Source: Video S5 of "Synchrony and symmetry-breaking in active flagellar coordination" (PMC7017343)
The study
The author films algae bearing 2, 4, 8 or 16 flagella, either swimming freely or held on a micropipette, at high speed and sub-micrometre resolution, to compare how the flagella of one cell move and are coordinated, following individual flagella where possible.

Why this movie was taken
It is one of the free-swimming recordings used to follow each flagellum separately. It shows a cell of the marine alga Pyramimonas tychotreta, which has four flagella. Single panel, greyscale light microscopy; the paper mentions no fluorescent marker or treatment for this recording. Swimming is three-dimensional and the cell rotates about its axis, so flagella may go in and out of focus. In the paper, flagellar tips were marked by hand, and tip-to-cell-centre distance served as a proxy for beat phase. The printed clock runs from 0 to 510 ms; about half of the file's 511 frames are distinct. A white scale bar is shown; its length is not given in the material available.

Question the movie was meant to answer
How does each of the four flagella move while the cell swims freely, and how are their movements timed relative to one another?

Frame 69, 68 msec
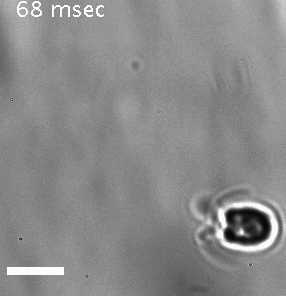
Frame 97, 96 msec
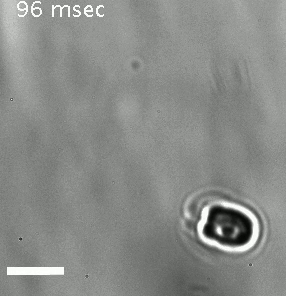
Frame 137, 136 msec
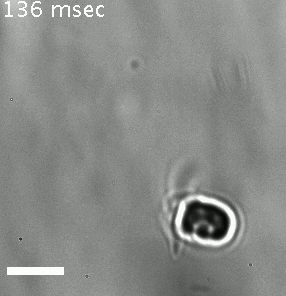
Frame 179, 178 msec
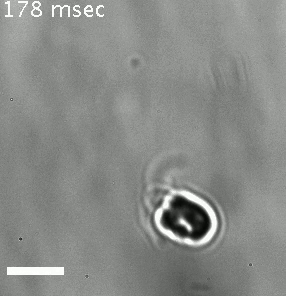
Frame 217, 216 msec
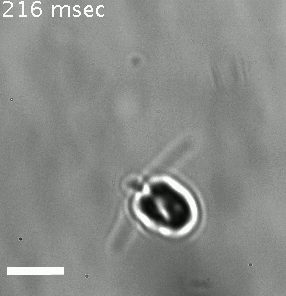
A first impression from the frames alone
One flagellum's beat period can be compared solo, near lock-step and during drift; solo and drifting periods look similar. Seen in frames and timings: while its partner is held still, this flagellum curls at the notch at about 47, 57 and 67 ms, a period near 10 ms. When the pair is almost in step, forward reaches come at about 103, 114, 125 and 135 ms, near 10.5 ms. When the pair drifts, the flagellum on the same flank sweeps at 136, 147, 156, 166 and 175 ms, again near 10 ms, and its partner sweeps about every 11 ms. Continuity of flank suggests that the one that never stopped is the faster one, and it also appears to lead in the second drift after about 260 ms. Inference: the cell provides a natural partner-off experiment, in which the faster flagellum has an intrinsic rate near 100 per second and locking pulls it toward a compromise rate. Established in Chlamydomonas: weakly coupled flagella with different intrinsic rates can lock and slip. The differences are well under 1 ms per beat and only about half the frames are distinct, so the effect is suggestive.

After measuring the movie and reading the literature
The flagellum that never stops runs slightly faster
In one swimming four-flagellate alga, one flagellum keeps beating while the opposite one pauses, and later gains one whole beat on it (ten beats to nine), but the movie cannot fix its solo rate well enough to show that locking pulls it off that rate, and the printed clock is probably about two-fold too fast.

The decisive test, a solo period precise enough to compare with lock and drift, cannot be made from this movie. What follows is one cell, one pause and one complete slip.

Each active flagellum sweeps back along its own flank about every ten frames, so a polar kymograph shows the two as opposed slanting lines. The other two stay curled, as the author says. The left/upper active flagellum reaches out at frames 5 and 15, is then held as a bulb until about frame 65 and strokes again from about 70. Its opposite never stops, and its sweeps can be followed through the change of view. The natural partner-off interval is real.

With both active, sub-frame timing shows that the soloist gains. From frame 94 to 147 the two are near in phase, at 10.54 and 10.62 frames. The soloist then shortens to 9.72 while the partner lengthens to 11.3, and by frame 205 the soloist has made ten beats to nine. A second near-lock follows, then a second drift in the same direction. The lead is not constant: from about 125 to 147 the partner was faster and caught up. Lock and drift differ in direct sweep timing, though not in measures that mix both flagella.

The key comparison is weak. Only about four beats are solo, and the cell is turning. Notch curls give about 10 frames, posterior sweeps 10-11, flank self-similarity 10.4-11.0, recoil 11.0, other fits 11.4. A solo value of 10.7 +/-0.6 cannot be told from lock. If it is truly above 10.05, fixed rates with simple attraction would fail. That locking pulls the soloist off its solo rate is thus untested, and so is any mechanism of coupling.

The absolute rate needs correction. Decoded frames are all distinct and the clock advances 1 ms per frame, but the author's kymograph shows the same pause and slip with beats of 21-23 ms, about 2.04 ms per frame, and SV4 prints 2 ms per frame for the same 0.9 s axis. The beat is most likely 44-50 per second, not 100.

Figure 3b already plots the pause and drift; the passages read do not discuss the pause or compare periods. The nearest work, in Chlamydomonas, did the analogous experiment by removing one flagellum, and related papers report faster beating in slips and model locking at an intermediate rate. This is a small new case of a known kind. None of three other movies opened could test it.

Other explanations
1. A faster beat state in slips, away from in-phase, as in Chlamydomonas (about 20%; may act together with the first). For: 9.7 in the slip v 10.4-10.5 near in-phase. Against: about 8% only, v 59 to 82 Hz in Chlamydomonas; the early second drift is not faster (10.7); waveform amplitude was not measured.
2. Working rates wander with time, activation state or load, with little coupling (about 30%; could coexist). For: the partner was briefly faster at 125-147; solo coincides with turning; one slip cannot show locking. Against: two near-in-phase dwells.
3. Projection from rotation and rolling. Very likely contributes to the spread of solo values (about 70% that it explains most of it); under 5% for the slip, where a whole beat is gained between flanks measured in the same frames.
4. Identity swap between epochs (about 5%). Against: sweeps followed one by one through frames 31-94.

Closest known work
PMC7017343 (source; passages opened): same cell; plots the pause and drift; no period comparison. 
PMC3973360 (nearest; passages opened): Chlamydomonas; one flagellum removed to reveal the other's own rate; slips between weakly coupled oscillators of different intrinsic rate; trans speeds up in slips. Differs: removal not natural pause, a biflagellate, many cells. 
PMC7616080 (passages opened): ptx1 antiphase 82 v in-phase 58 Hz, like wild-type slips; here about 8%. 
PMC11098555 (passages opened): model with 45 and 65 Hz flagella locking near 50 Hz, the 'compromise rate' stated formally. 
Left as new: only sub-frame beat timing across one natural pause and one slip in one Pyramimonas cell, and the clock discrepancy. Searches found no Pyramimonas paper with solo v paired periods; the search is limited to open papers.

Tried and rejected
Flank self-similarity, recoil and whole-crop lag as drift measures: they mix the two flagella (recoil fit in drift x 9.68 v y 10.78), and, taken alone, show little lock-drift difference. R34-40 sweep detection missed several soloist beats. Template detection on frames 1-45 gave 12-frame intervals at the edge of the slope search; rejected because the view rolls. No Adler or noise model was fitted: one slip and about four solo beats do not constrain it. Fig. 3b was read by eye, about +/-1 ms, so it serves for time base and direction only; its f3 solo spacing (about 22.5 ms) against drift spacing (about 20.8 ms) is a hint. An earlier draft's '4-18% faster' was wrong: the difference is about 1% in the first near-lock, 9% over the slip and 16% in its drifting part.

